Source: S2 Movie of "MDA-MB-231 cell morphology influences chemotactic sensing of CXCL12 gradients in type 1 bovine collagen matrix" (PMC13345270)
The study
The authors embed MDA-MB-231 cells, a human triple-negative breast cancer line, in type 1 bovine collagen (1.5 or 2.0 mg/mL) in an Ibidi chemotaxis µ-slide. They apply gradients of the chemokine CXCL12 (0 to 500 ng/mL) and measure movement and shape of single cells.

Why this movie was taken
It is the 300 ng/mL CXCL12 condition in 2.0 mg/mL collagen; S1 Movie is the control without chemoattractant. Cells are unlabelled and filmed in bright field; images were inverted so that cells have a dark outline. Coloured marks are overlays from the tracking software CellTraxx, not fluorescence; the paper does not say what each colour means. CXCL12 was added to the left reservoir, so the gradient runs along x; that the frames keep this orientation is assumed. Images were taken every 10 min for 24 h, but this file has only 37 frames and no clock, so its frame interval is uncertain. Scale bar 100 µm.

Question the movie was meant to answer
How do the cells move, and what shapes do they take, in collagen with a CXCL12 gradient?

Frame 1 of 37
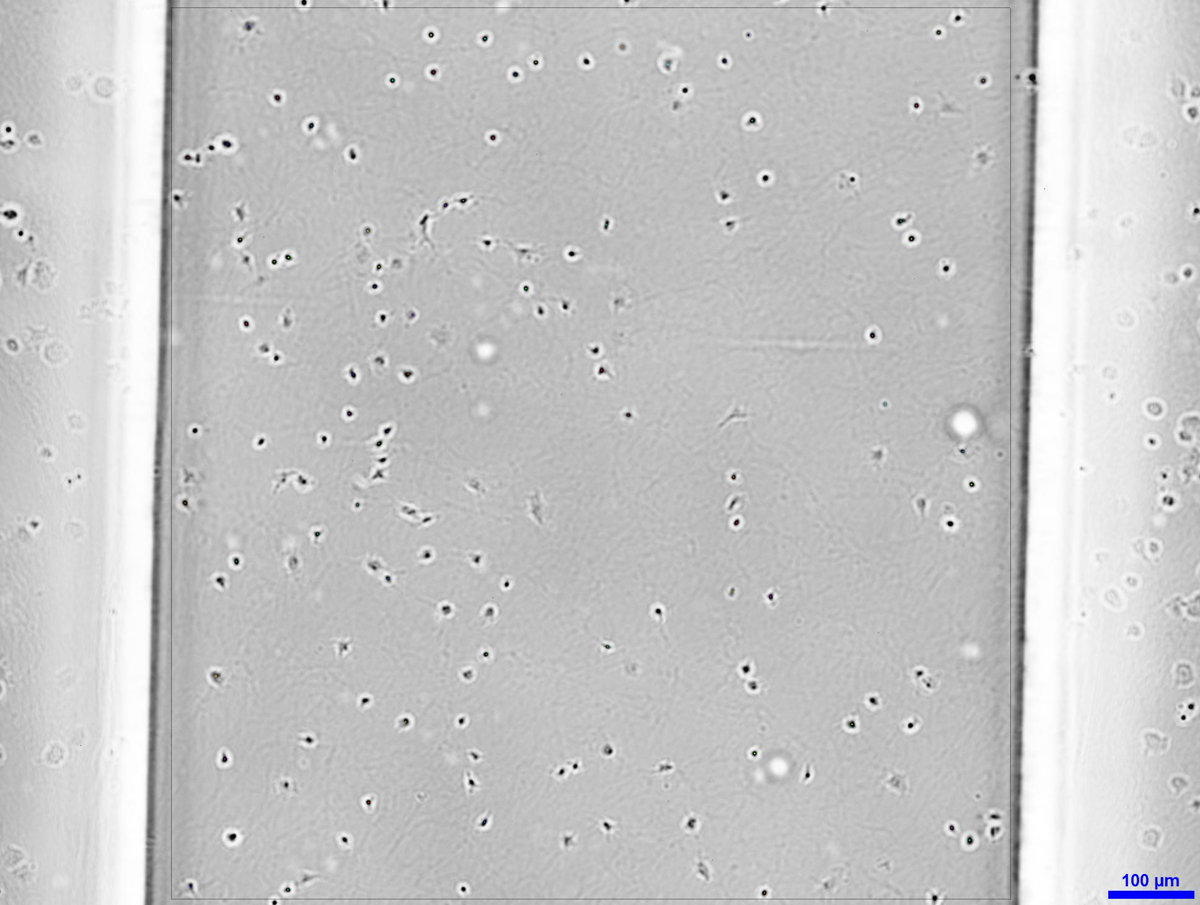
Single MDA-MB-231 breast cancer cells sit in a collagen I gel that serves as both foothold and obstacle: in such matrices, integrins let cells grip and pull on fibres, and cells advance by squeezing through pores or cutting the network with proteases. This line is known to carry CXCR4, the CXCL12 receptor, which signals through Gi to PI3K, Rac and Rho-family pathways that shape actin protrusion and contraction. A cell could read the gradient by comparing receptor occupancy across its body, then protrude more on the richer side. The experiment asks whether 300 ng/mL CXCL12 biases direction toward the source, assumed to lie left, or instead alters speed and shape.

At the start, most cells in the gel strip are compact and round, with few visible protrusions, as expected of cells that have gripped the matrix little or are moving in a rounded, amoeboid way. A minority are already spindle-shaped, branched or spiky, so some have engaged the fibres. Cells lie at several depths, since some are sharp and others blurred, so part of any migration will be hidden along the viewing axis. They are somewhat denser on the left, but this probably reflects uneven seeding; one frame cannot show attraction.

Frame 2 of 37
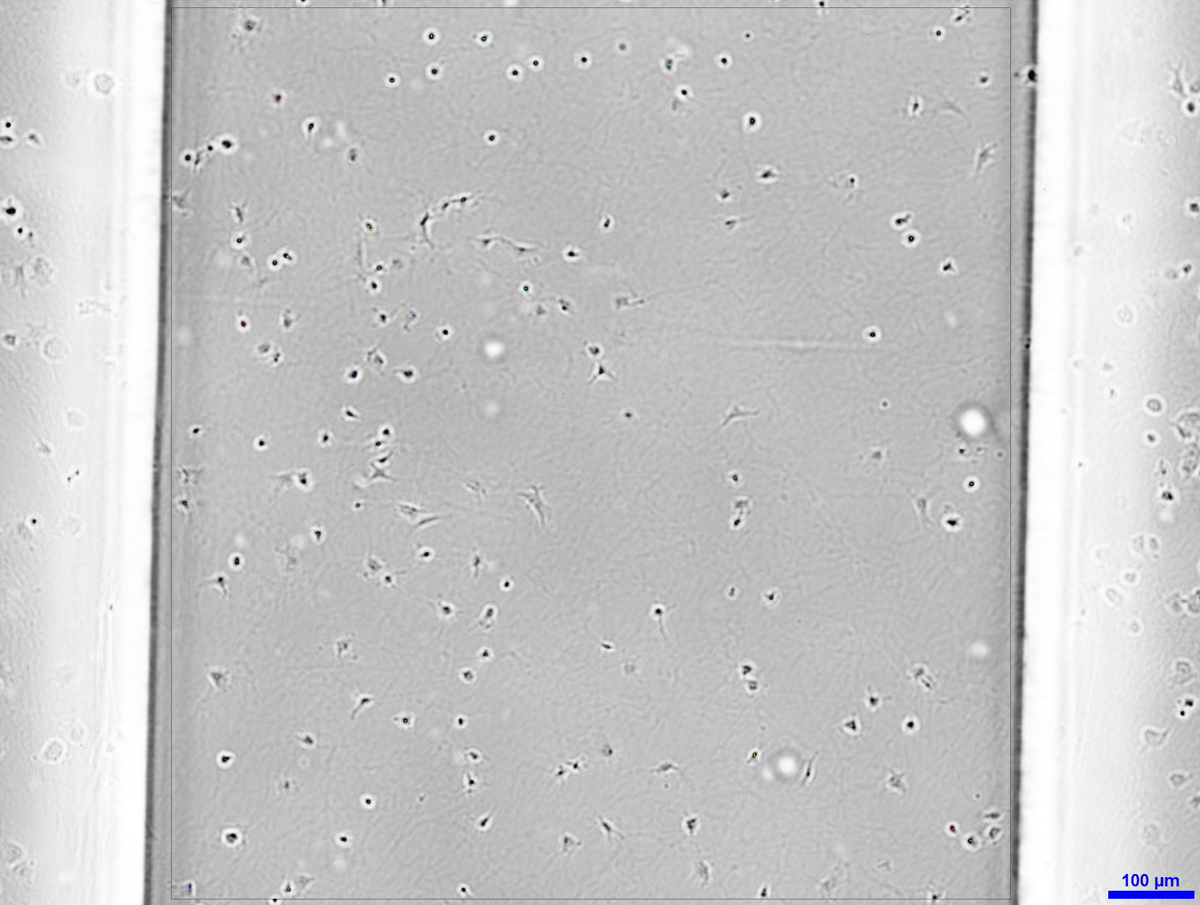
Some of the round cells are now engaging the collagen: they change to spindle, triangular or star shapes while their bodies stay nearly where they were. In the lower left, one compact cell has stretched into a spindle with a long process, another has become triangular with fine extensions, and a neighbouring pair has drawn out pointed tips. Such protrusions are probably actin-driven, with integrin adhesions catching on fibres so that myosin can pull against them.

The processes point in various directions, with no evident preference for the assumed CXCL12 source. Spreading this early may simply be recovery after embedding. In the control without chemokine the share of round cells falls by a similar amount over its first frame, so CXCL12 is not needed to start it, although CXCR4 signalling could still add to it.

About half of the cells remain round and have hardly moved, so over this interval their rounded shape suggests weak engagement with the matrix rather than the amoeboid migration I offered as an alternative.

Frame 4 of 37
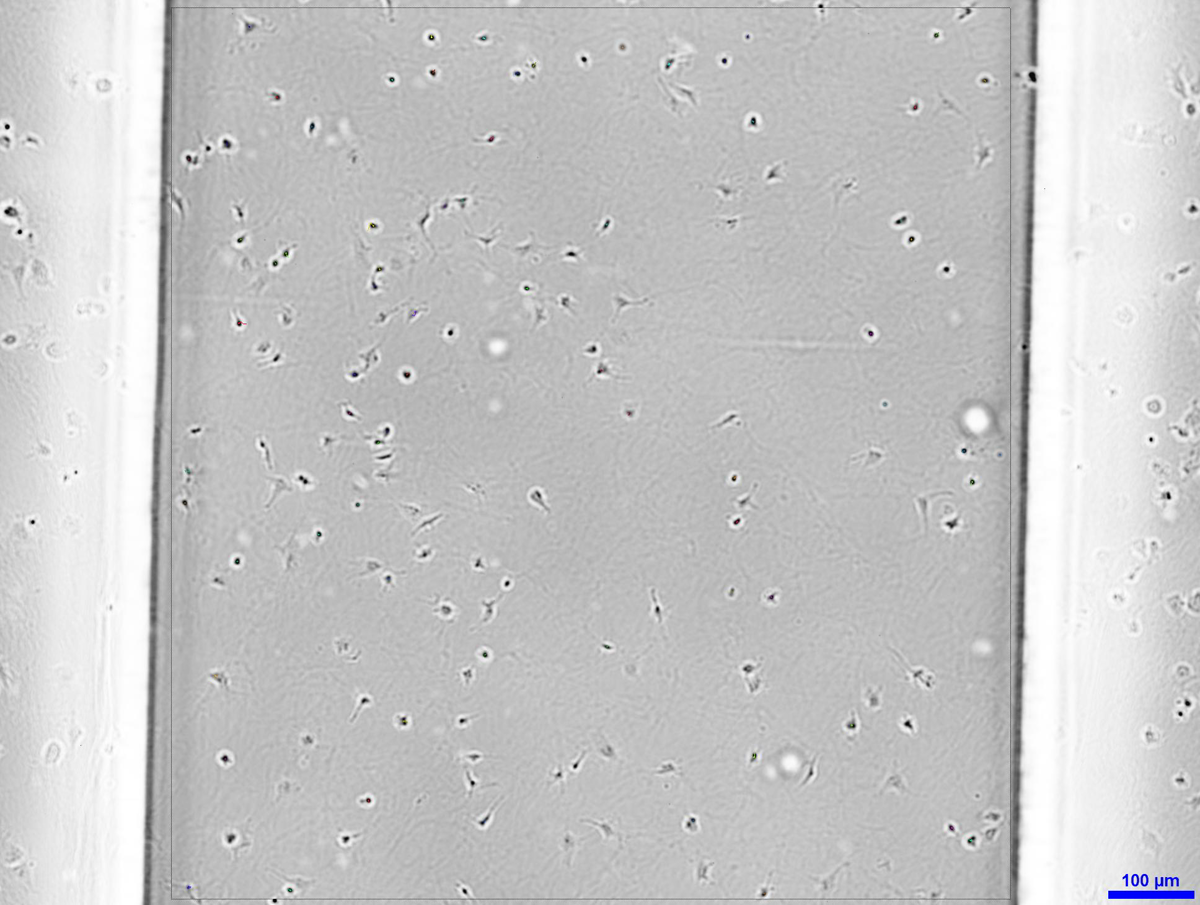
The cells are now cycling between protrusion and retraction, as if testing the collagen. Left of centre in the gel, one cell that was broad and branched has pulled in most of its arms and become a teardrop with a short tail, its body barely displaced. Near the left side, a neighbour sent out a long thin process and withdrew it within about one frame, while a nearby round cell stretched into a spindle. Probably, actin pushes a process out, and it persists if integrins hold on fibres or collapses under myosin tension if they do not.

This refines my earlier reading: a compact cell is not necessarily one that never engaged the matrix, since it may be between attempts.

More cells are elongated than before, but many near the top remain round and in place. The new spindles lie at varied angles, some across the assumed gradient, so protrusion shows no clear bias toward CXCL12 yet.

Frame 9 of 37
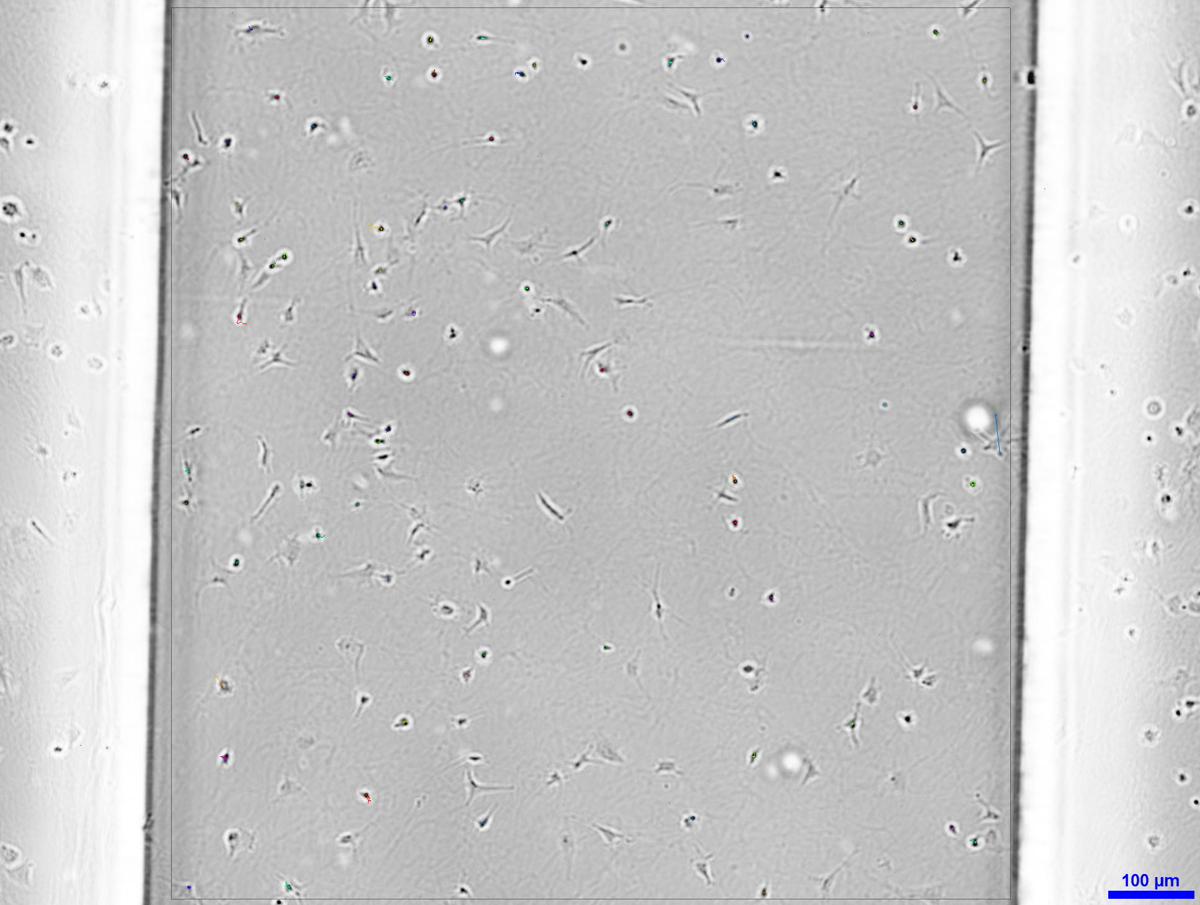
Many cells now hold their elongated shape instead of quickly withdrawing it, which suggests that adhesions to the collagen are lasting longer. The teardrop cell I described as between attempts re-extended into a spindle within one frame and has stayed one since, supporting that reading. Other cells have settled into thin spindles or three-armed stars, for example near the upper right edge and in the lower left. A spindle probably reflects one dominant axis of actin protrusion and myosin tension, perhaps guided by local fibres. In a star, competing arms may pull against each other and hold the body in place.

The change is not one-way: a spiky cell in the upper right and another near the lower left have rounded up again, while many cells near the top have stayed compact throughout.

Shape is changing much more than position. Most identifiable bodies have shifted by about a cell length or less, and the long axes point in many directions, so sustained migration toward CXCL12 is still not evident.

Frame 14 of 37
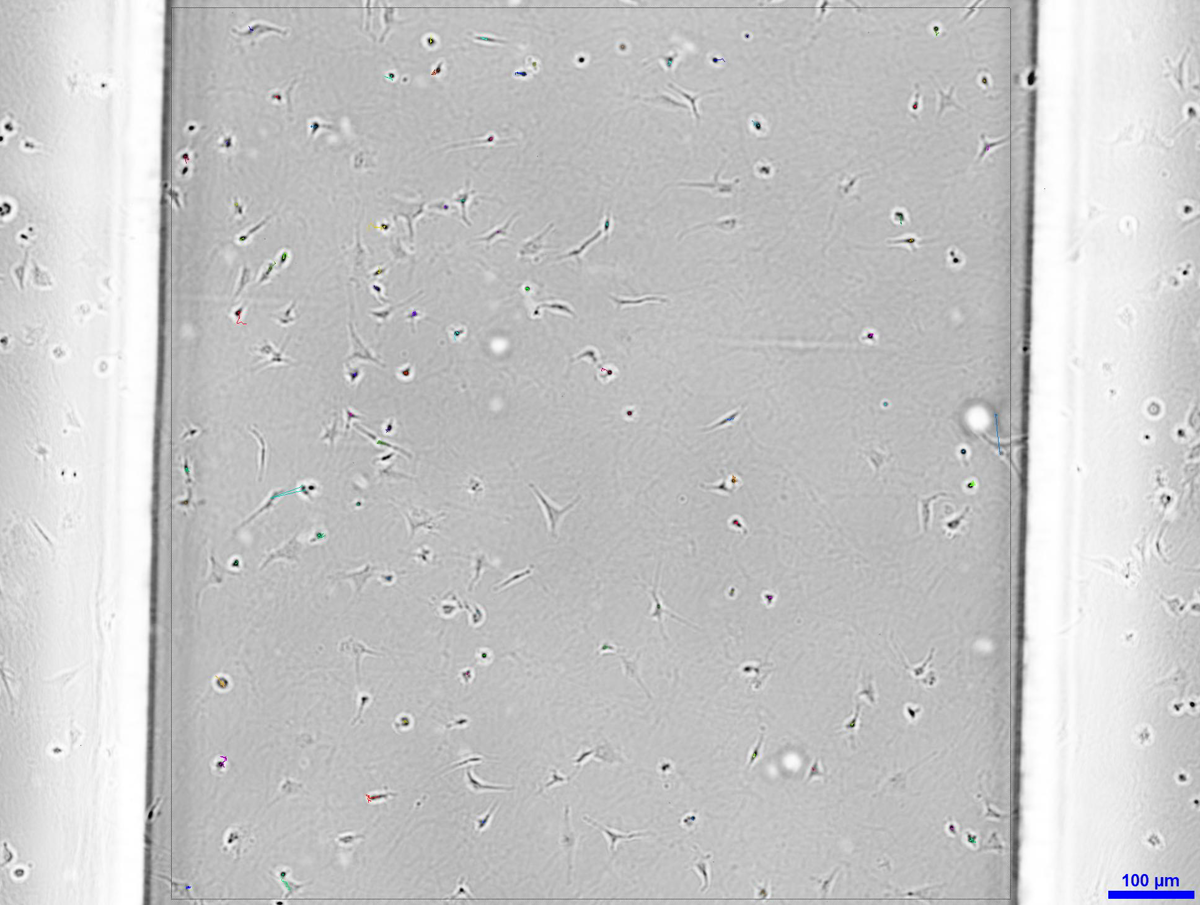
The cells keep remodelling their polarity without leaving their place in the collagen. Near the centre, a thick spindle branched within one frame, narrowed back to a spindle over the next two, and then put out a sideways arm again to become the three-armed star seen now. A cell with one dominant axis can therefore gain and lose competing arms quickly, probably as new actin protrusions grip other fibres and let go. Above it, a branched cell pulled in its arms and rounded, as did a triangular cell below, while a compact cell in the lower left stretched into a spindle. This tempers my suggestion that elongated shapes were stabilising: some last, but others turn over.

Near the left edge, the lower-left cell that had rounded up has lost its last irregular projections and is now a smooth sphere. That is complete loss of grip, and could be rounding before mitosis.

Left of centre, a spindle lengthened toward a round neighbour and now seems to meet it, though they may lie at different depths. The track line joining them probably reflects a linking error, not rapid migration. Most bodies have shifted less than a cell length, in no common direction, so CXCL12 attraction remains unshown.

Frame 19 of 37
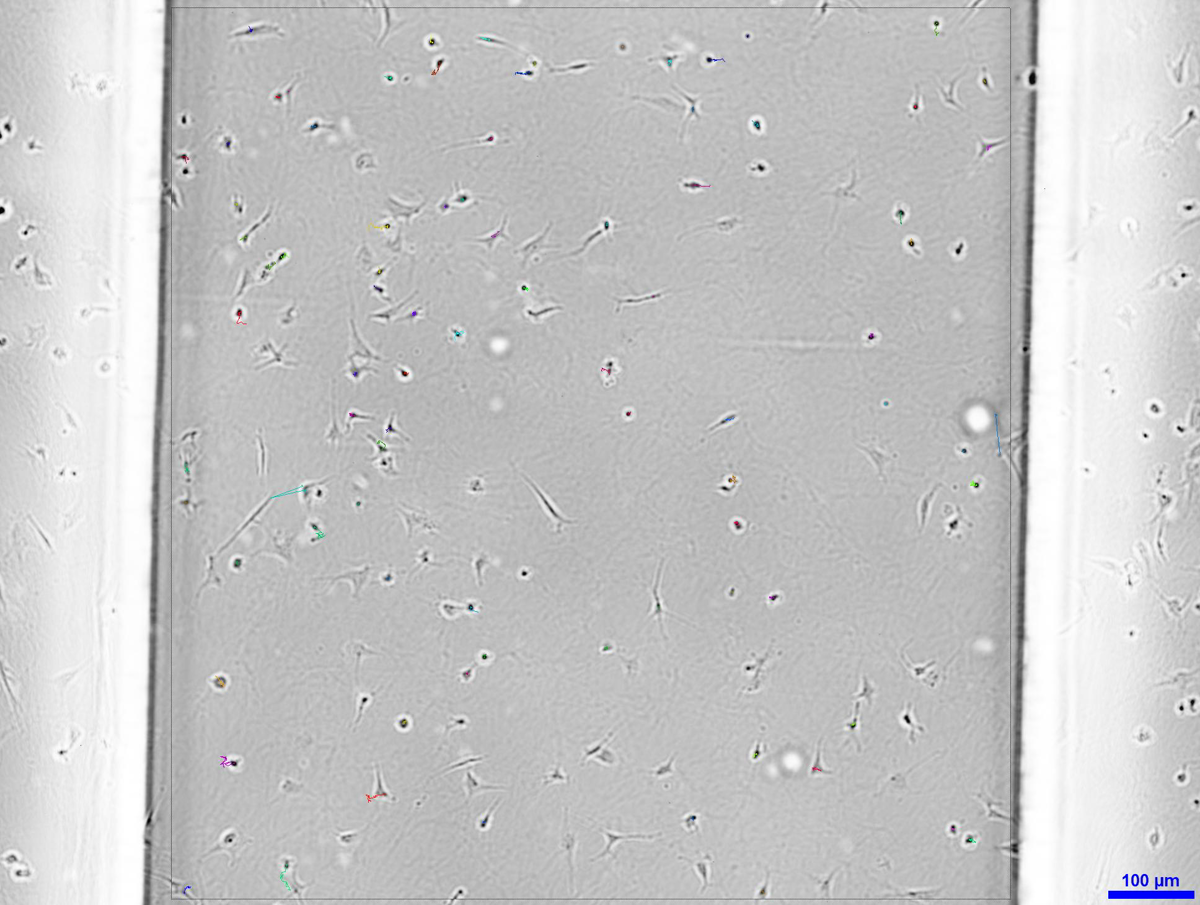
The cells are still turning polarity over: arms that pull against each other can be released in favour of one axis. The central three-armed star lost its sideways arm and became a long spindle within about three frames, with its body almost in place. Probably one arm's adhesions gave way and myosin retracted it, leaving tension along the remaining axis.

Just above the centre, a cell was drawn some 20 µm onto a compact neighbour, and the pair is now one cluster of small round bodies. That looks like blebbing or fragmentation, possibly cell death, though no viability marker tells which.

Other cells switched shape in both directions. A spindle in the lower left gained an upright arm, while spindles right of centre and in the upper right compacted. The smooth sphere in the lower left is unchanged and undivided. Near the top, a cell that had stayed round stretched into a spindle, so prolonged compactness is reversible.

Small displacements disagree in direction: the compacting cell right of centre ended up slightly nearer the assumed CXCL12 source, but a rounded cell in the lower left moved about 15 µm away from it. Most bodies stayed put, which still looks like local probing rather than chemotaxis.

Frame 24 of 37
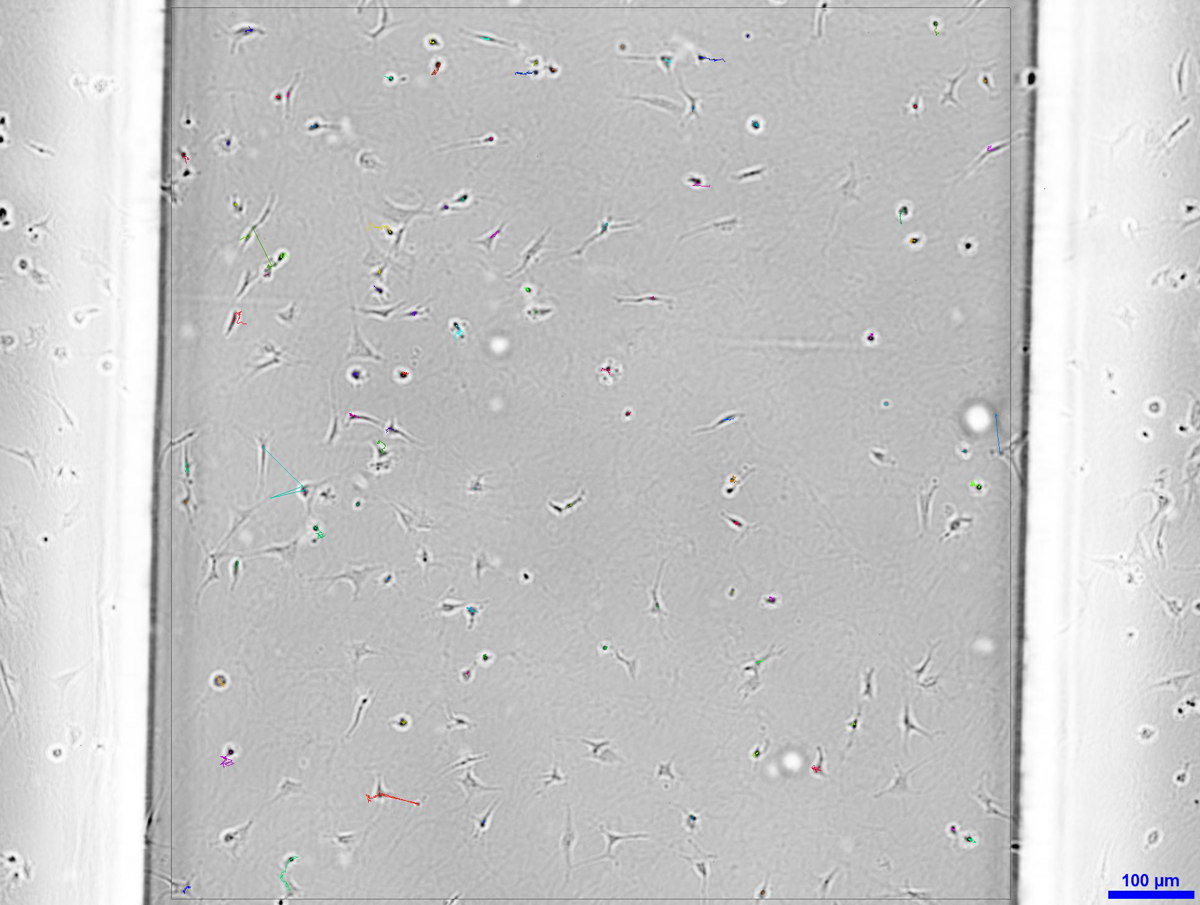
The cells keep exchanging compact and elongated states within roughly one to three frames, but they convert little of this into travel. Near the left edge of the gel, a rounded cell stretched into a spindle within about one frame, and two compact cells right of centre also elongated, again showing that roundness is reversible. Conversely, a long spindle near the centre bent into a V and shortened, and a star on the right drew in its arms. Probably myosin shortens a cell when adhesions to collagen release.

One spindle near the top rounded up at its end nearer the assumed CXCL12 source, shifting its centre by perhaps 20–30 µm. This shows how a polarised cell could advance by retracting its rear, but one step is not chemotaxis.

Left of centre, a cell extended a process to a neighbour, perhaps making contact. The new long, straight tracks probably link different objects, so they are not evidence of fast migration.

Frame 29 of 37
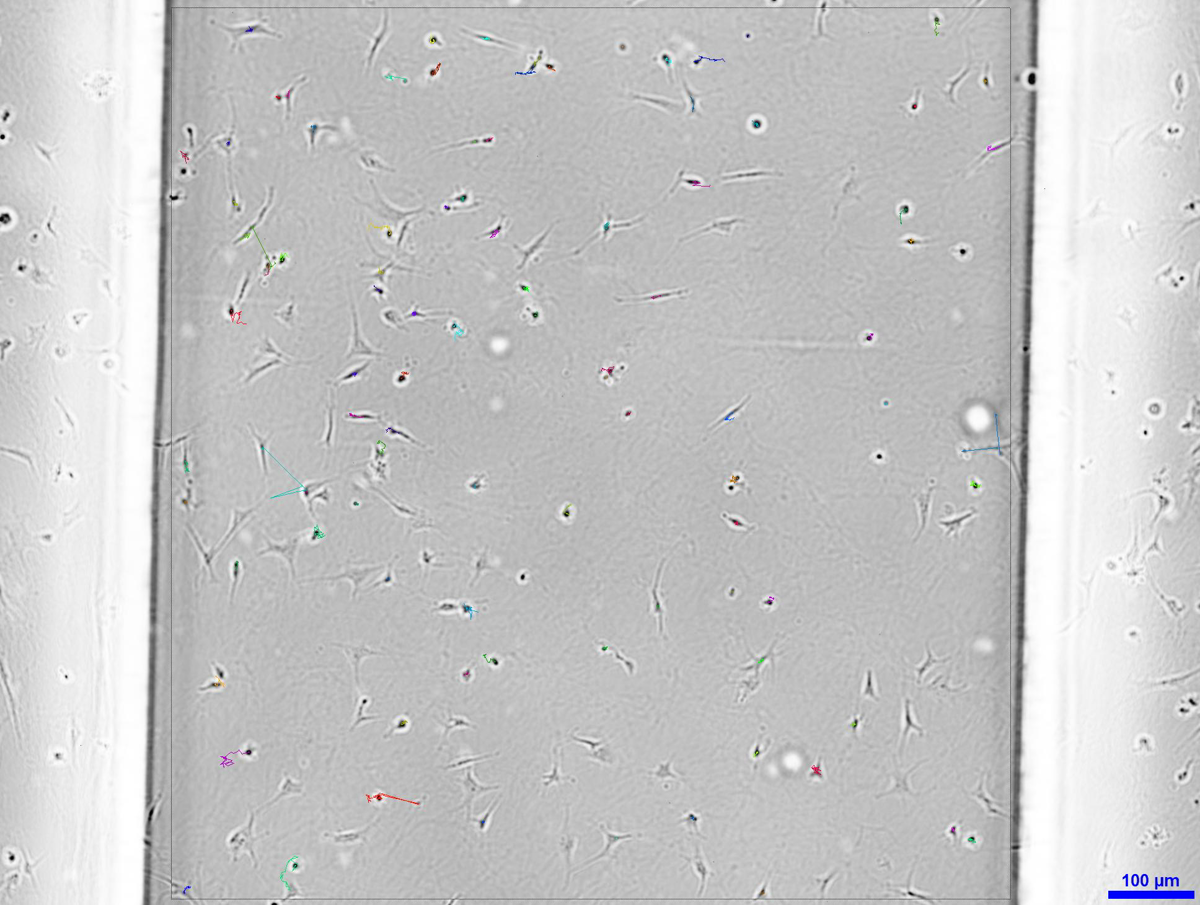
One cell has divided: the smooth sphere in the lower left, round and arm-free for about twelve frames, elongated, pinched and became two bodies over two frames. Both daughters are already sending out processes that point away from each other. This is the sequence expected of this line, since over 99% of MDA-MB-231 cells in collagen were reported to withdraw their protrusions before dividing (PMC4872764). Letting go of the matrix is thus part of the division cycle as well as of migration.

Other cells are still trading polarity for compactness in place. Near the centre, the cell that had bent into a V compacted within one frame, stretched briefly, and has been compact since. Probably its remaining adhesions to collagen let go and cortical myosin pulled the body together; its outline is less smooth than that of the dividing cell, so mitosis is not the obvious reading.

Left of centre, a round cell made the opposite change, stretching into a spindle within about two frames and holding it, while a long spindle beside another cell above it rounded up. In the upper centre, two cells lengthened.

The clearest displacement is a compact cell in the lower left that moved roughly 20 µm away from the assumed CXCL12 source. Most bodies barely shifted, so a common chemotactic direction is still not evident.

